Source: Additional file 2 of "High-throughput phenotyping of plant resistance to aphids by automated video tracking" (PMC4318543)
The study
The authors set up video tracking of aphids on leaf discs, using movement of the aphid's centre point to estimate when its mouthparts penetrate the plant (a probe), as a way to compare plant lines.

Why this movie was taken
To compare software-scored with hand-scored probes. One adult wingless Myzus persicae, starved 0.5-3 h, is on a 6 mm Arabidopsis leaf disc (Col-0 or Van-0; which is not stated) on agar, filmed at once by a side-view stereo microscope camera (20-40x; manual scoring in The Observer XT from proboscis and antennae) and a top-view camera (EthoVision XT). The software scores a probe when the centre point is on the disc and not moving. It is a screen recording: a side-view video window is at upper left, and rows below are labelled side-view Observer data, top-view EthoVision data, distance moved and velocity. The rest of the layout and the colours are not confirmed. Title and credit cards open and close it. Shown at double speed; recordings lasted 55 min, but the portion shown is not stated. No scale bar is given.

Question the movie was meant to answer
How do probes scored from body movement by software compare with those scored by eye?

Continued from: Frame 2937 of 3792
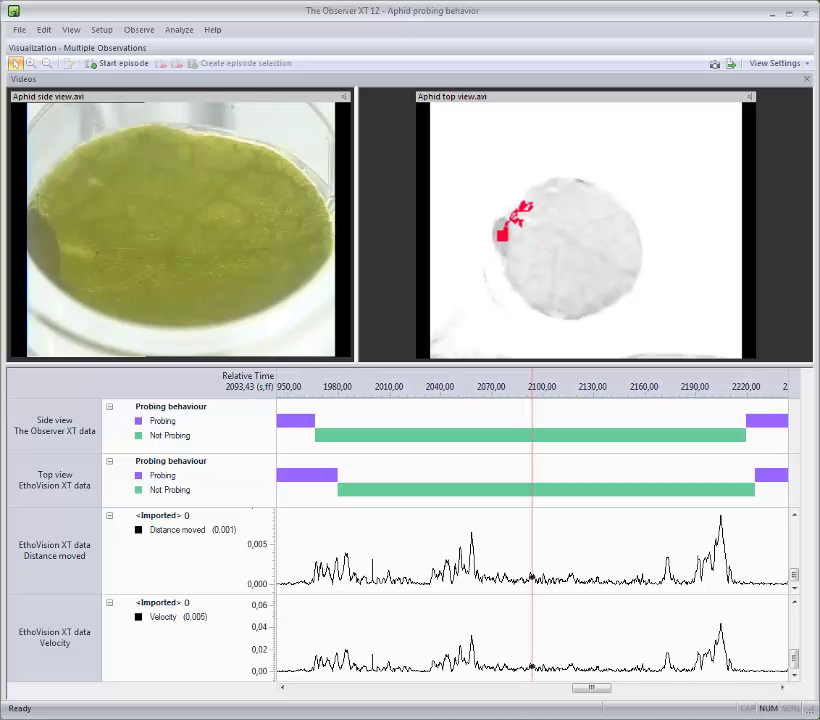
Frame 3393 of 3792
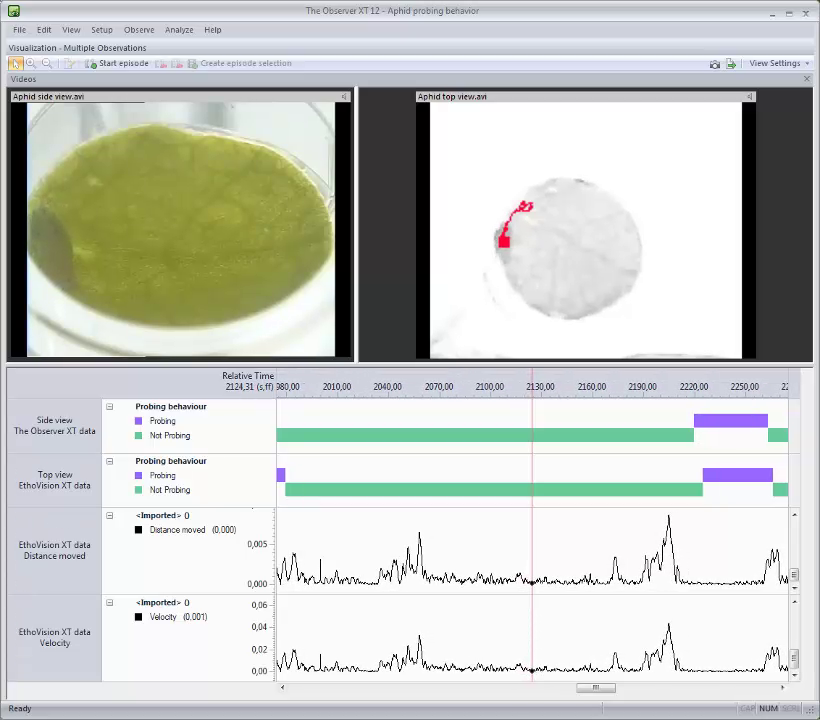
The aphid keeps inching along the cut edge without probing, its centre moving only about 0.2 mm in 31 s. From about 2119 s more of its body lies over the leaf and within the side view, so it is probably working back from the rim. By 2124 s velocity is down to 0.001, yet neither method scores a probe: another slow spell of searching rather than a body tethered by its stylets.

The record ahead shows that the next probe is brief. The observer scores it from about 2220 to 2263 s and the software from about 2225 to 2266 s, and movement resumes as the observer's score ends. In electrical recordings from other aphid studies, probes shorter than about 3 minutes are taken to end in the epidermis or outer mesophyll [PMC9784399], so the aphid probably tests this site and leaves it; why is unknown.

The software lags by only about 3 s at this withdrawal, against 13 s before, perhaps because the body's movement exceeds its criterion sooner. Late boundaries at both ends nearly cancel, giving similar durations of roughly 43 and 41 s.

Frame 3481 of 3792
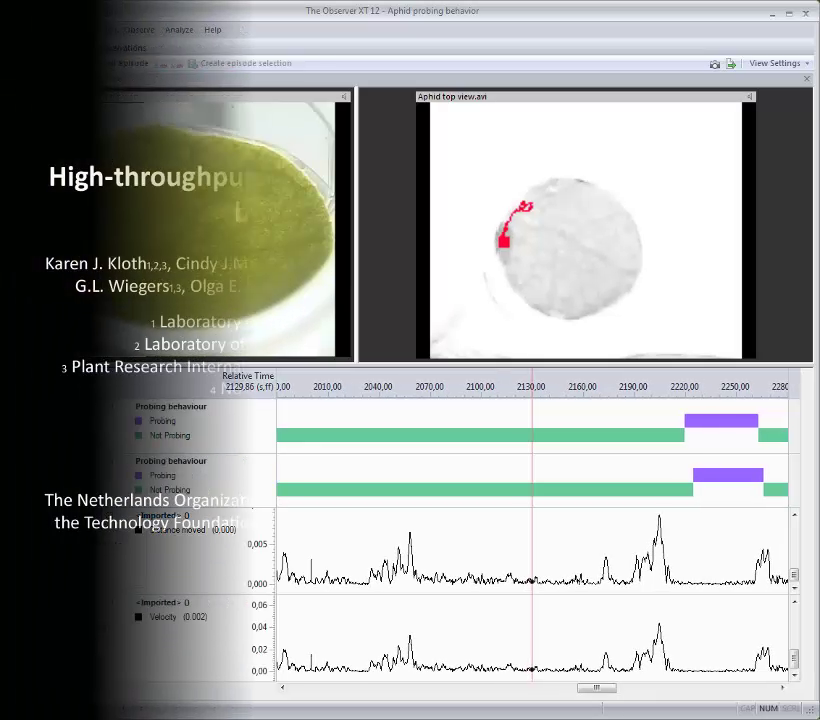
The aphid is still at the leaf's cut edge with its stylets scored as uninserted when playback gives way to the credits. From 2124 to 2130 s its centre hardly shifts, and both methods score not probing. Its velocity of 0.001-0.003 overlaps the 0.000-0.002 seen while the stylets anchored it, so momentary speed alone cannot separate slow searching from probing.

The record ahead reaches about 2281 s. After the brief probe and the burst that ends it, movement drops by about 2270 s to low but still jagged values, and neither method scores a new probe in the remaining 10 s or so. The aphid probably slows while still making small leg or body adjustments.

For this animal, both methods score the same probes, with software boundaries late by about 3-13 s. Agreement on when the body is tethered leaves stylet depth and sap intake unknown, and the second probe is known only from the traces.

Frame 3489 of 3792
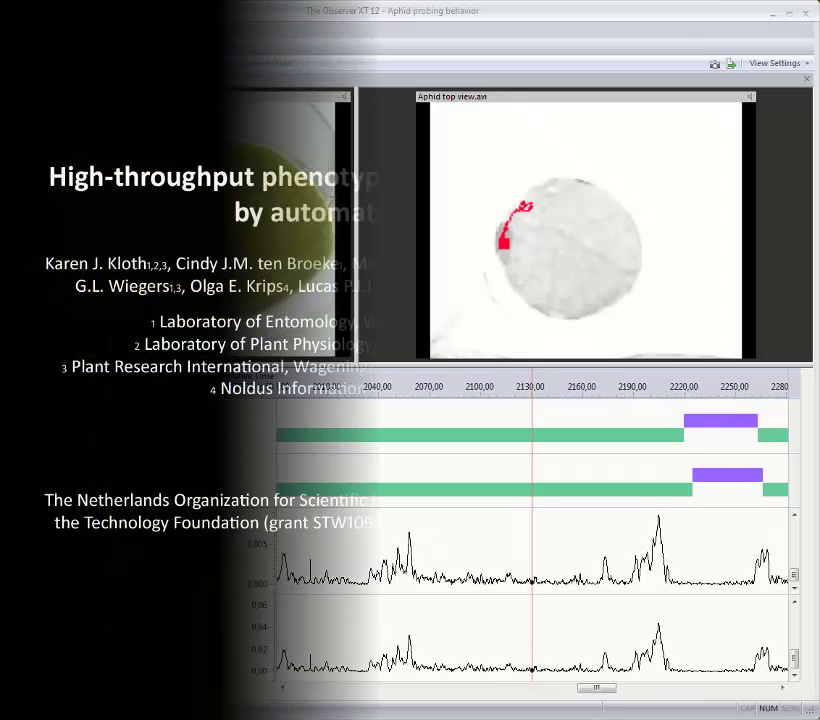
The aphid shows no new behaviour here: it remains at the cut margin of the leaf disc, between probes, as the credits cover the recording. The clock is now hidden, but the time cursor still sits near 2130 s with both methods scoring not probing. Its tracked centre shifts by no more than tracking jitter, too little to count as a step.

The track still visible from above has a small tangle leading into a run along the edge. That fits the sequence already described, lingering and pivoting followed by edge-following, which is probably a local search for somewhere to probe or a way off the disc.

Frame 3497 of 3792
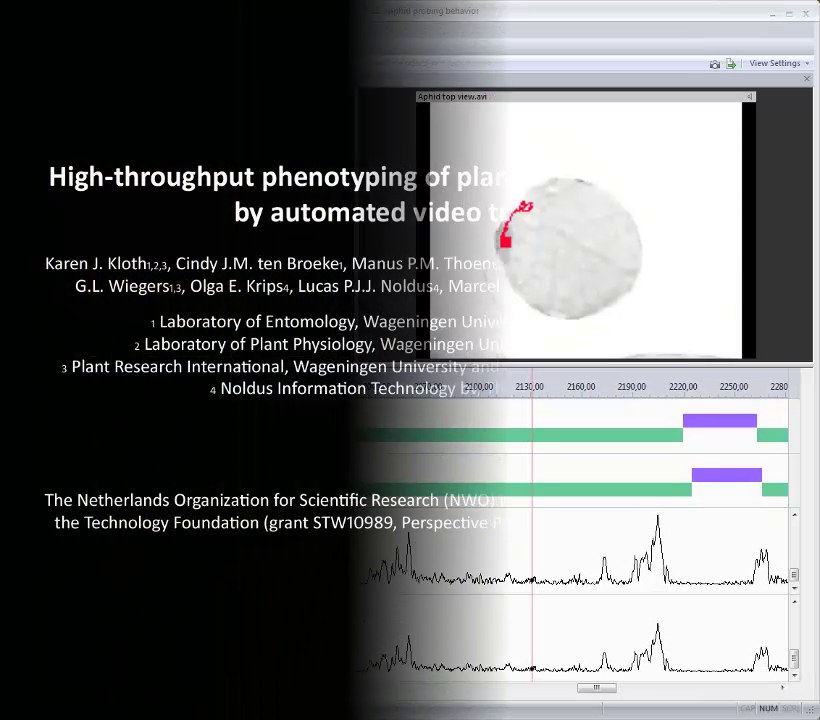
The aphid does nothing new in this last fraction of a second. It stays at the cut margin with its stylets scored as uninserted by both methods, and its tracked centre shifts by only about 0.1 mm, too little to separate a small body adjustment from tracking jitter. The side view is now covered, so posture can no longer be checked.

The record still visible refines my point that momentary speed cannot separate slow searching from probing: persistence helps. From about 2130 to 2165 s the slow aphid keeps producing small ripples of movement, probably from leg adjustments and body sway, whereas during the brief probe from about 2220 s the trace stays almost flat for some 40 s, as expected of a body held by its mouthparts. The earlier lull, at about 2023-2033 s, was just as flat but lasted only about 10 s. Either an untethered aphid can hold that still for a short while, or its proboscis was briefly engaged then; the trace cannot decide.

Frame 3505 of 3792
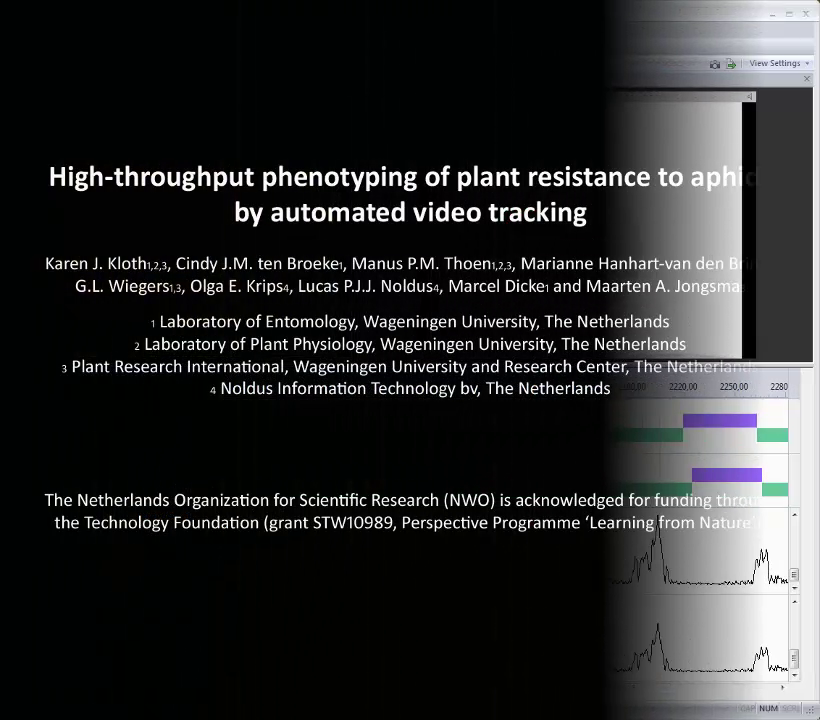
The aphid can no longer be followed, because the credits now cover the leaf disc and its tracked position, so nothing new can be said about its behaviour near 2130 s.

The last part of the record still showing sharpens one earlier reading. During the brief probe the movement traces lie almost flat, as expected if the stylets hold the body. After the burst that follows withdrawal, from about 2270 s, they fall but stay visibly more jagged. The aphid is therefore probably still making small leg or body adjustments, although tracking noise could contribute. Because it never becomes as still there as in the probe, the software's lack of a new probe score in this stretch says little about whether it requires a pause.

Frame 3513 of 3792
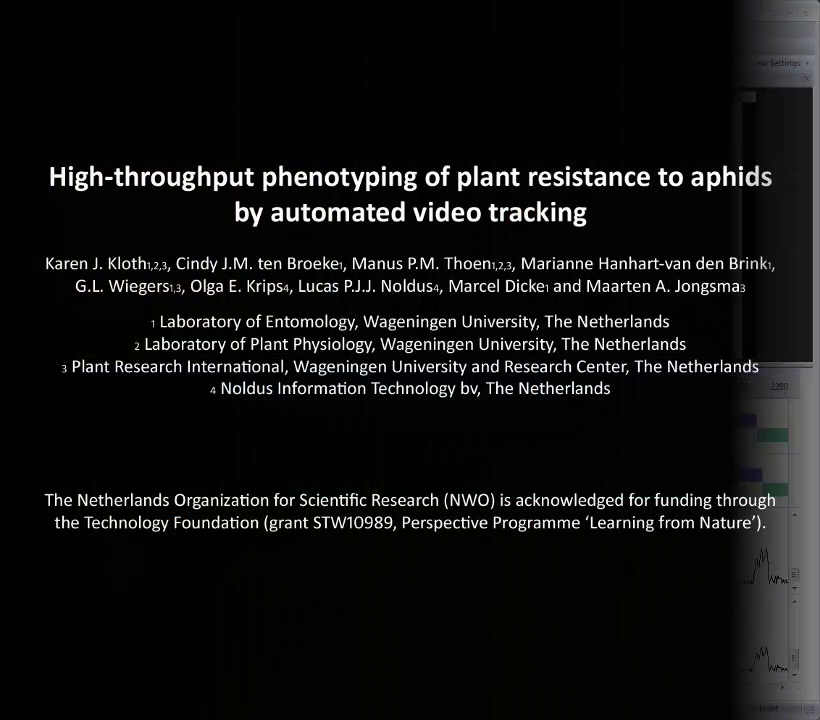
Nothing new can be said about the aphid itself, which stays hidden near 2130 s while the credits cover nearly all the remaining record. What is left is the end of the brief second probe, where the untethering can be put in order. Movement begins to climb at about 2261-2262 s, the observer scores the probe's end at about 2263 s, and the software follows at about 2266 s, close to the first of two movement peaks.

The aphid probably starts to shift its body as it pulls the stylets free, although smoothing of the trace or the observer's reaction time could produce the same small lead. The software's switch near the peak supports my suggestion that it waits for movement to pass a criterion. Its delay would then depend on how vigorously the aphid leaves: about 3 s here, against about 13 s after the first probe, when it mostly reoriented in place.

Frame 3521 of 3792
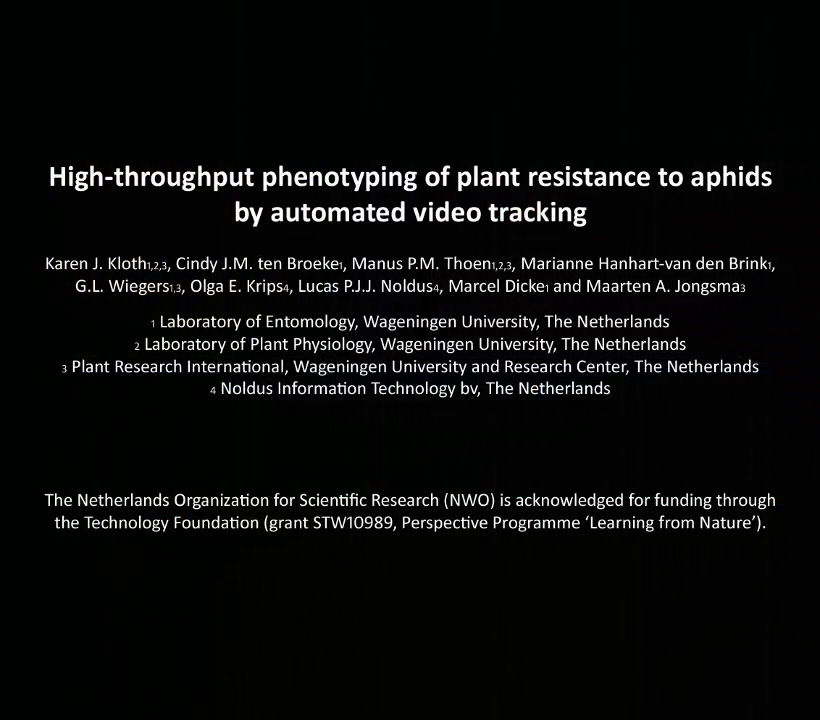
The aphid gives no further evidence of what it does, because the credits now cover the whole recording. Its last visible state stands: at the cut margin near 2130 s, stylets scored as uninserted, with a brief probe still to come on the record.

For this one animal, the two long still periods matched the times when the observer judged the stylets inserted. The three probe boundaries that both methods recorded differ by about 3-13 s, with the software later each time, so the lag matters little for a probe lasting minutes. It would matter more for the shortest test probes, which in other aphid studies can last well under a minute and mostly sample the epidermis. A pause requirement, if there is one, could miss those. No such probe was scored here, but the head-down stillness at about 2023-2033 s is the kind of event that could hide one. Whether this leaf resisted feeding remains unknown, since neither stylet depth nor sap intake was measured and no second plant line was shown.

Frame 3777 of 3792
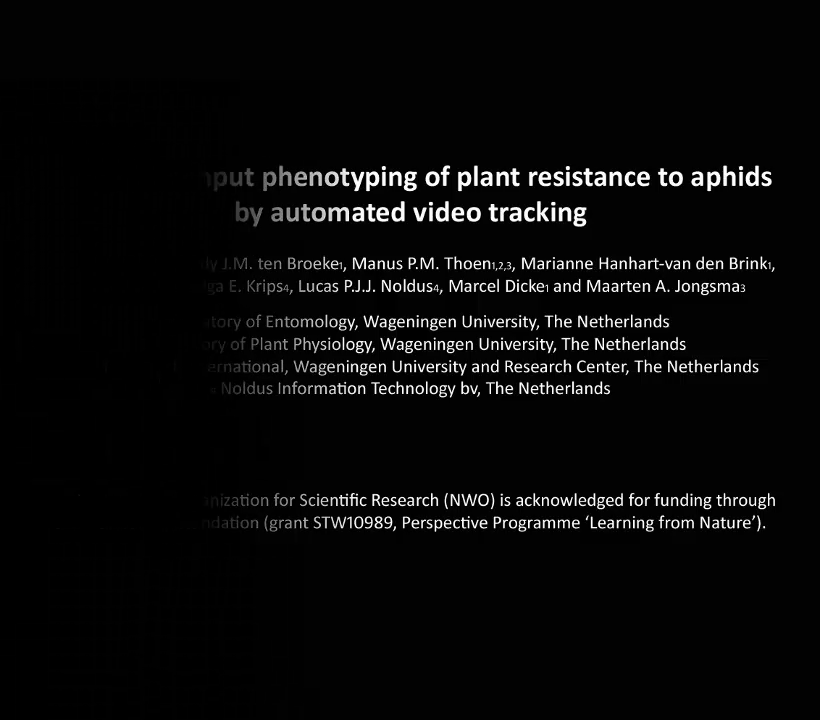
The aphid and its leaf disc stay out of sight to the end, as only the credits remain and are now fading, so this interval adds no evidence about its behaviour. It was last seen at the cut margin near 2130 s, scored as not probing, and the traces beyond that run only to about 2281 s.

Probing should not be read as feeding: both scores report only that the stylets were probably in the leaf. From other work, an aphid spends much of its early probing on finding a path between cells, salivating and sampling cell contents. It needs on average about 25 minutes to pass through epidermis and mesophyll to the vascular bundle [PMC4892728], and takes in phloem sap in quantity only after reaching a sieve element. The first probe was already under way when the record began, so it could have reached that stage; the brief second one probably did not, but the movie shows neither. Telling them apart would need electrical recording of the stylets' position.

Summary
The aphid feeds through stylets pushed between leaf cells, and while inserted they tether its body, so stillness can stand in for penetration. Playback follows about 1910-2130 s, and the traces extend to about 2281 s. From before 1750 s the aphid stayed nearly motionless near the disc margin, scored as probing by both methods. From about 1954 s an appendage, probably an antenna, began to swing while the body stayed still; an antenna passed the margin by about 1964 s, and the body moved at about 1967 s as the observer scored the probe's end. It probably withdrew its stylets and sampled its surroundings, then stepped to the edge by 1992 s. At about 2023-2033 s it held still with head lowered and an antenna apparently laid back, unscored by either method. It then turned right round, walked back along the cut edge near 2058 s and crept there until the credits near 2130 s. The traces alone show a later burst near 2205 s and a brief probe, about 2220-2263 s by eye. Stylet depth and sap intake were never visible.

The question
The movie answers partly: in this one aphid, both methods scored the same two probes, but the software marked the three visible boundaries later. The first probe ended at 1967 s by eye and 1980 s by software (frames 193, 1113, 1569), because early reorientation barely moved the centre point. The second ran 2220-2263 s by eye and 2225-2266 s by software (frames 2937-3489), so the durations, 43 and 41 s, nearly match. The lull near 2023-2033 s was not scored by either method (frame 2025), though its trace is as flat as a probe's. Two probes, one seen only in traces, cannot give error rates, test very short probes or show how a long rest would be scored.

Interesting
The antenna probably gives earlier notice than the body: it began moving some 13 s before the scored withdrawal, while the centre point stayed still. I am moderately sure, since the appendage is thin and seen only in part. Tracking antennae alongside electrical recording would show whether they move before the stylets leave.

The 10 s pause at 2023-2033 s may have been a very short probe or a pressed proboscis that neither method counted, because it combined a lowered head, an antenna laid back and probe-like stillness. It may equally have been a rest; the mouthpart tip is not resolved. Simultaneous electrical recording would decide, though its tether wire could itself alter movement.

The aphid stayed near the cut margin throughout the played portion. In the study's recording of 20 aphids at once, most still animals sat well inside their discs, so this is not a general habit. It may be following an edge, seeking a way off, or responding to wound chemicals; I am sure of the position, not the cause. Compare discs with intact leaves, and freshly cut with aged or inert edges.

